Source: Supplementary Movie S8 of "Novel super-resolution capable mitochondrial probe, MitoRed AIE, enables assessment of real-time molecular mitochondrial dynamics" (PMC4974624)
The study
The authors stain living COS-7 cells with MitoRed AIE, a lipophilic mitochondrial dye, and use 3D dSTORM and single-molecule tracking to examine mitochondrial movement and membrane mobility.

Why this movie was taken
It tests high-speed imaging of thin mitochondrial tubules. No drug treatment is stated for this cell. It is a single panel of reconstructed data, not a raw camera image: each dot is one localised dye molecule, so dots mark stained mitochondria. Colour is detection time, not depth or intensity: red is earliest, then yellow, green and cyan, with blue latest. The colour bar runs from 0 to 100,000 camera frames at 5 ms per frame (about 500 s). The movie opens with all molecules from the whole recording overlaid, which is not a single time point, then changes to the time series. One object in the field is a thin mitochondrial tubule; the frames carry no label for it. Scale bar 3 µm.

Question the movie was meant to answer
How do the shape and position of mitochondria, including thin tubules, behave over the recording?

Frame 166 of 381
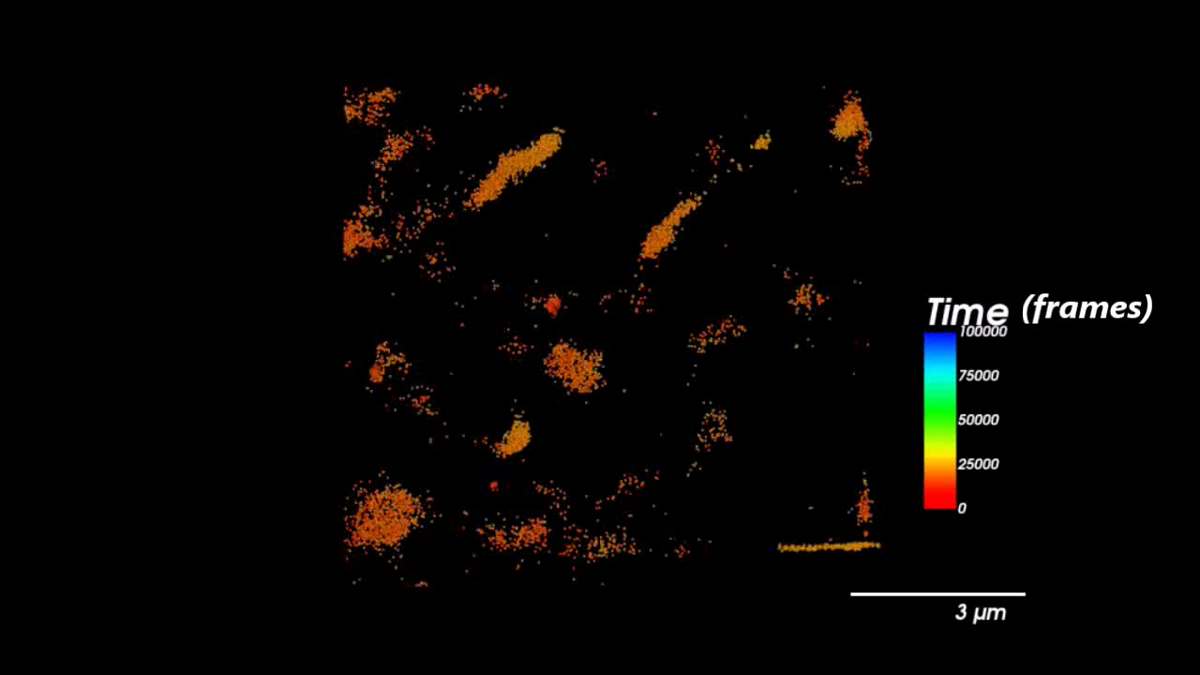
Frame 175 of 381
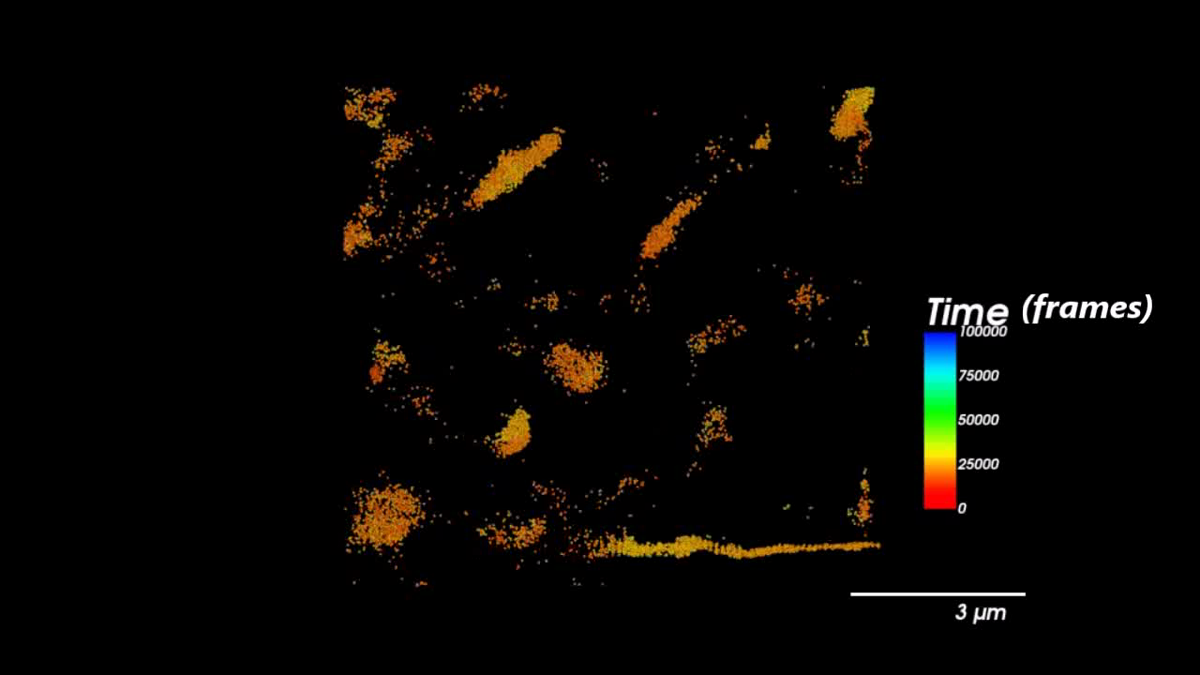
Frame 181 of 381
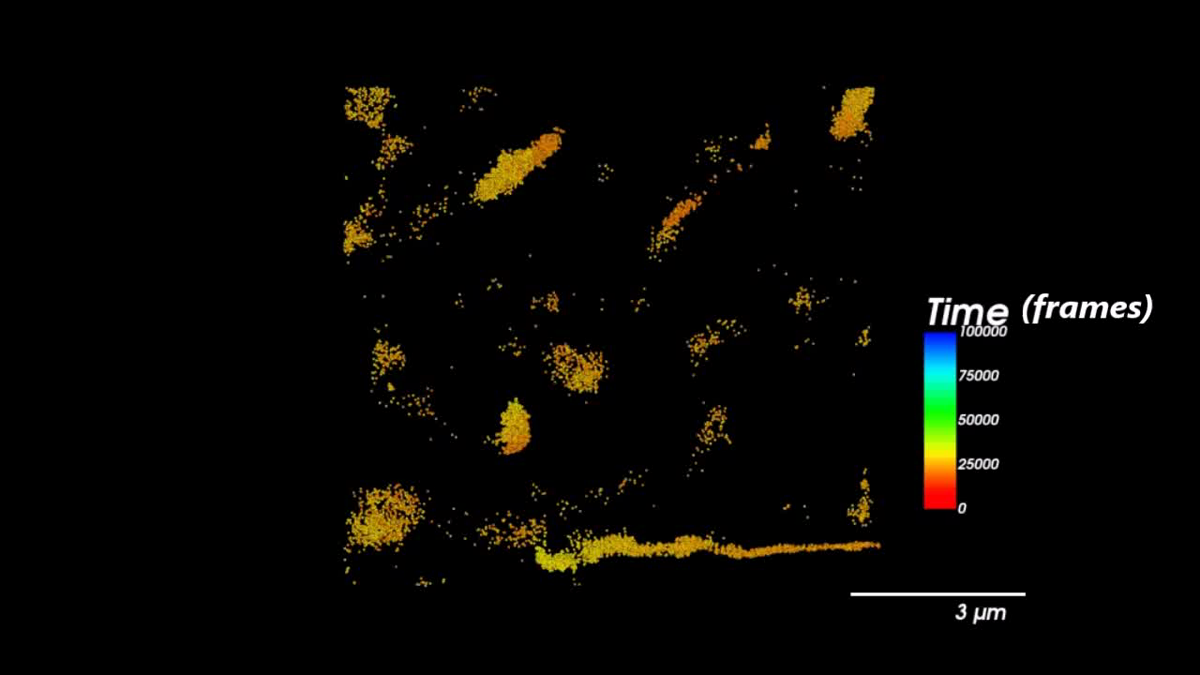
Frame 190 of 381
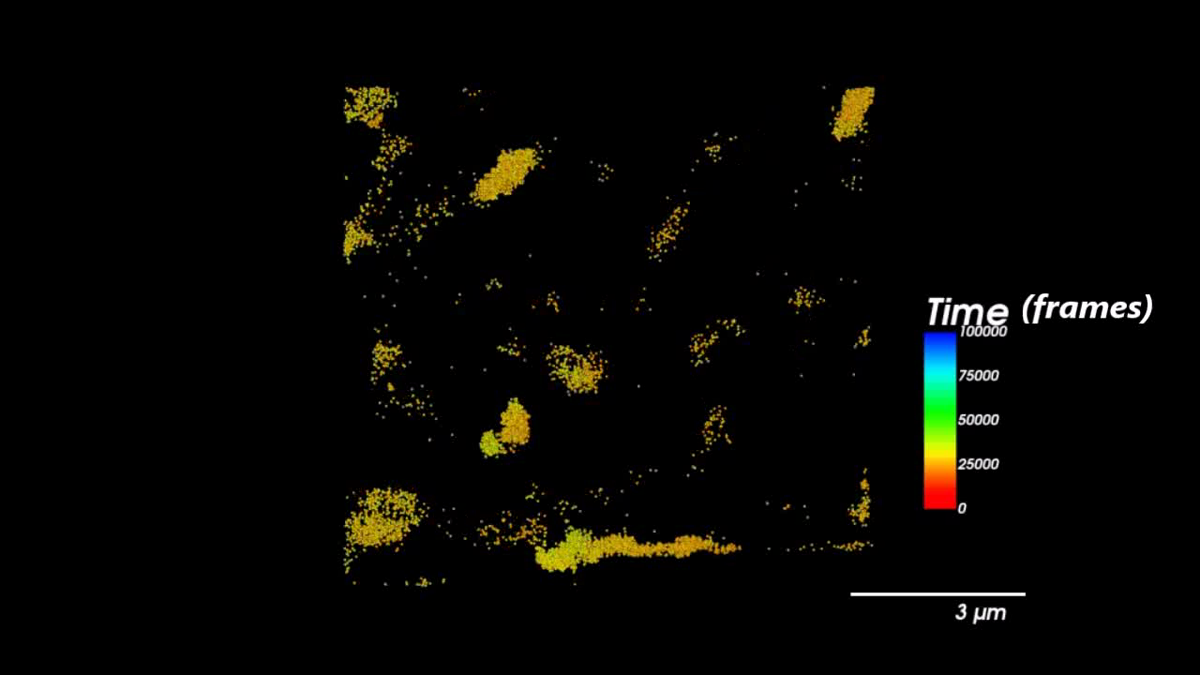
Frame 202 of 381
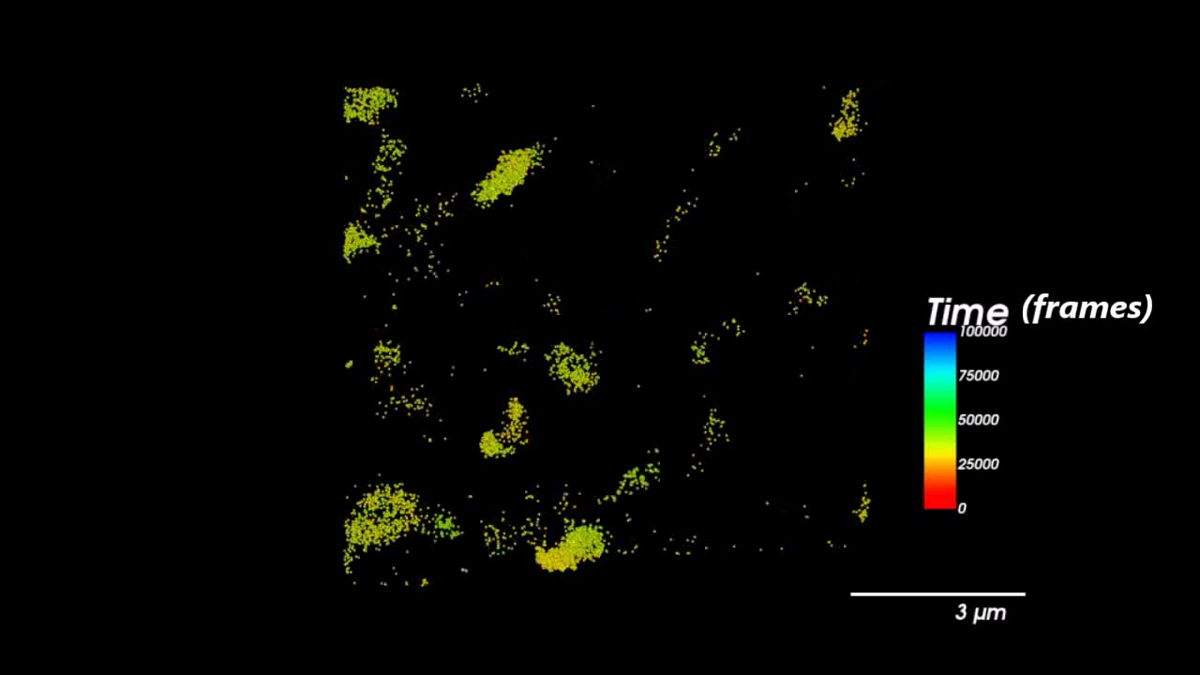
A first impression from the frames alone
The 'thin tubule' behaves like the path of a small, heavily stained traveller that is narrow while fast and wide when it stalls. Seen: the line fills from the field edge inward. It is only about 0.1-0.15 µm wide where the front advances fast, about 0.3 µm farther on, and a rounded body about 0.6 µm across where it stops. The rear then expires unrefreshed, while stationary bodies nearby keep refreshing. The line is also packed far more densely than the stationary bodies in the same time window. Inference: the source may be a compact, multi-dye object localised again and again as it moves, so the line records a trajectory, its width reflects localisation error plus sideways wobble, and point density acts as an inverse speedometer. Candidates are a short narrow mitochondrion, a detached tubule tip, a mitochondrion-derived vesicle, or another dye-loaded compartment. Alternatively, a stretched mitochondrion rounds up on stopping. If the trajectory reading holds, a pooled super-resolution image can make a moving organelle look like a thin tubule.

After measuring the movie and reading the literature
Dense "thin tubule" looks like a moving object's trail
In one event in one cell, the densely dotted thin "mitochondrial tubule" appears to be mainly the pooled trail of a short stained body that moved along a line and ended as a wider rounded body, although sparse dots left along the line mean a faint thin tether cannot be excluded.

This report rests on one object in one event. The decisive tests, short windows of raw localisations and organelle markers, cannot be run on a rendered movie.

A thin line enters from the right edge and ends in a rounded body. The authors call it a thin mitochondrial tubule. Did several micrometres of it exist at once?

For the dense signal, probably not. The display advances about every 6 s and keeps dots about 7-8 steps, so a view pools roughly 47 s. In 4 of 4 measurable steps new dots fill adjoining segments without overlap. The dense line then empties in the same order, while two stationary bodies keep most of their signal. Matching front and rear suggests a body of at most about 0.7 µm in the fast stretch, against 5.8 µm of line. This is a bound that depends on the display window.

One measurement speaks against a clean trail. After emptying, occupancy stays near 0.04, about 11% of peak and above its level before arrival, and sparse on-path dots fade only over several steps. A faint tether behind a moving bulb is therefore possible. Dots also lie along the left half of the path before arrival (23 within 12 px), but only 5 in the right half, so a pre-existing track is suggestive at best.

The width claim is weaker. The line widens from about 0.1 to 0.5 µm, following distance along the path (rho -0.88) and not local slowness (rho 0.28). The resting body is not a slowly wobbling point: 860 of 874 pixels, across 0.79 x 0.57 µm, expire in one step. But a thin rod of this length is too small in volume for that ball, and three later trails do not clearly repeat narrow-when-moving. Real rounding, reorientation, or centroid collapse when many dyes emit together all remain open.

The paper already shows movement: Fig. 5B tracks this object along the line and on to the upper right. What remains new is the evidence that the pooled dense line, from which a diameter was taken "at position of highest speed", behaves as a trail. My speed, 0.13-0.20 µm/s, is below the published 660 nm/s maximum; a brief peak is not excluded, and the figure and movie scale bars disagree by about 15%.

Motion in pooled localisation images is a known hazard. This is one likely case, with identity resting on dye selectivity and no independent repeat.

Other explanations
1. Thin tubule or tether still joined to the edge behind a moving bulb. FOR: transient sparse dots on the emptied line; dynamic tubulation makes 80-350 nm tubules in COS-7. AGAINST: dense signal is not renewed behind the front. A densely stained tubule of several µm: about 8%; a faint tether: about 25%, compatible with the dense line being a trail.

2. Small spot whose width is localisation error plus slow wobble (reader's version). FOR: narrow at first. AGAINST: filled resting body within about one step; width not tied to local speed. Fast jitter is not excluded. About 10%.

3. Centroid collapse: many dyes emitting together fitted as one, making a wider body look thin until dye is spent. FOR: width grows with distance since entry; later trails are not clearly narrow. AGAINST: nothing direct; photon data needed. About 30%, may combine with the trail reading.

4. Lysosome, vesicle or other compartment. FOR: small, motile, no marker in this movie. AGAINST: Fig. S1 shows overlap with MTDR and little with LysoTracker, in other cells. About 20%.

5. Movement along a pre-existing faint structure. FOR: at x 640-720, 23 dots within 12 px of the path before arrival and 54 after. AGAINST: the right half has only 5 before, and an off-path cluster there has 14 of its own after; left-half dots may belong to the neighbouring sparse body. About 25%, compatible with a trail.

6. Drift, focus or splicing. AGAINST: neighbours stay in place. Under 2%.

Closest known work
Nearest: the source paper PMC4974624 (opened), which already tracks this object and plots its speed, but treats the pooled line as a tubule and measures its diameter. Left as new: step-by-step evidence that the dense line fills and empties like a trail, in 1 event.

PMC7478960 (opened, passages): KIF5B-driven mitochondrial tubules, 80-350 nm, COS-7. Same width range; those are continuous tubules from a parent mitochondrion.

PMC6013701 (opened, passages): rod-like mitochondria shorten in retrograde runs. Shape change with transport; different cell, length and not width.

PMC10215794 (opened, passages): review of 80-200 nm organelle extensions and nanotunnels.

PMC10998583 (abstract only): thin tails detach from mitochondria.

PMC10603262 (abstract only): motion spreads localisations in long live acquisitions, for chromatin.

In 6 searches I found no paper re-reading this line as a trail.

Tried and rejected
Width as local speed readout: not supported (rho 0.28, p 0.29; colour timing is noisy). Density as inverse speedometer: not supported; new pixels per step are 379, 417, 624 and 449 and the fastest stretch is already dense, but overlap hides counts. Slow wobble as the cause of stall width: rejected at about 6 s resolution. Repeat of narrow-when-moving in 3 later trails: failed or inconclusive. Exact length: only bounds, since the display window is not a whole number of steps. A check used a wrong crop and is replaced by a check. Raw-data tests and marker tests could not be run.

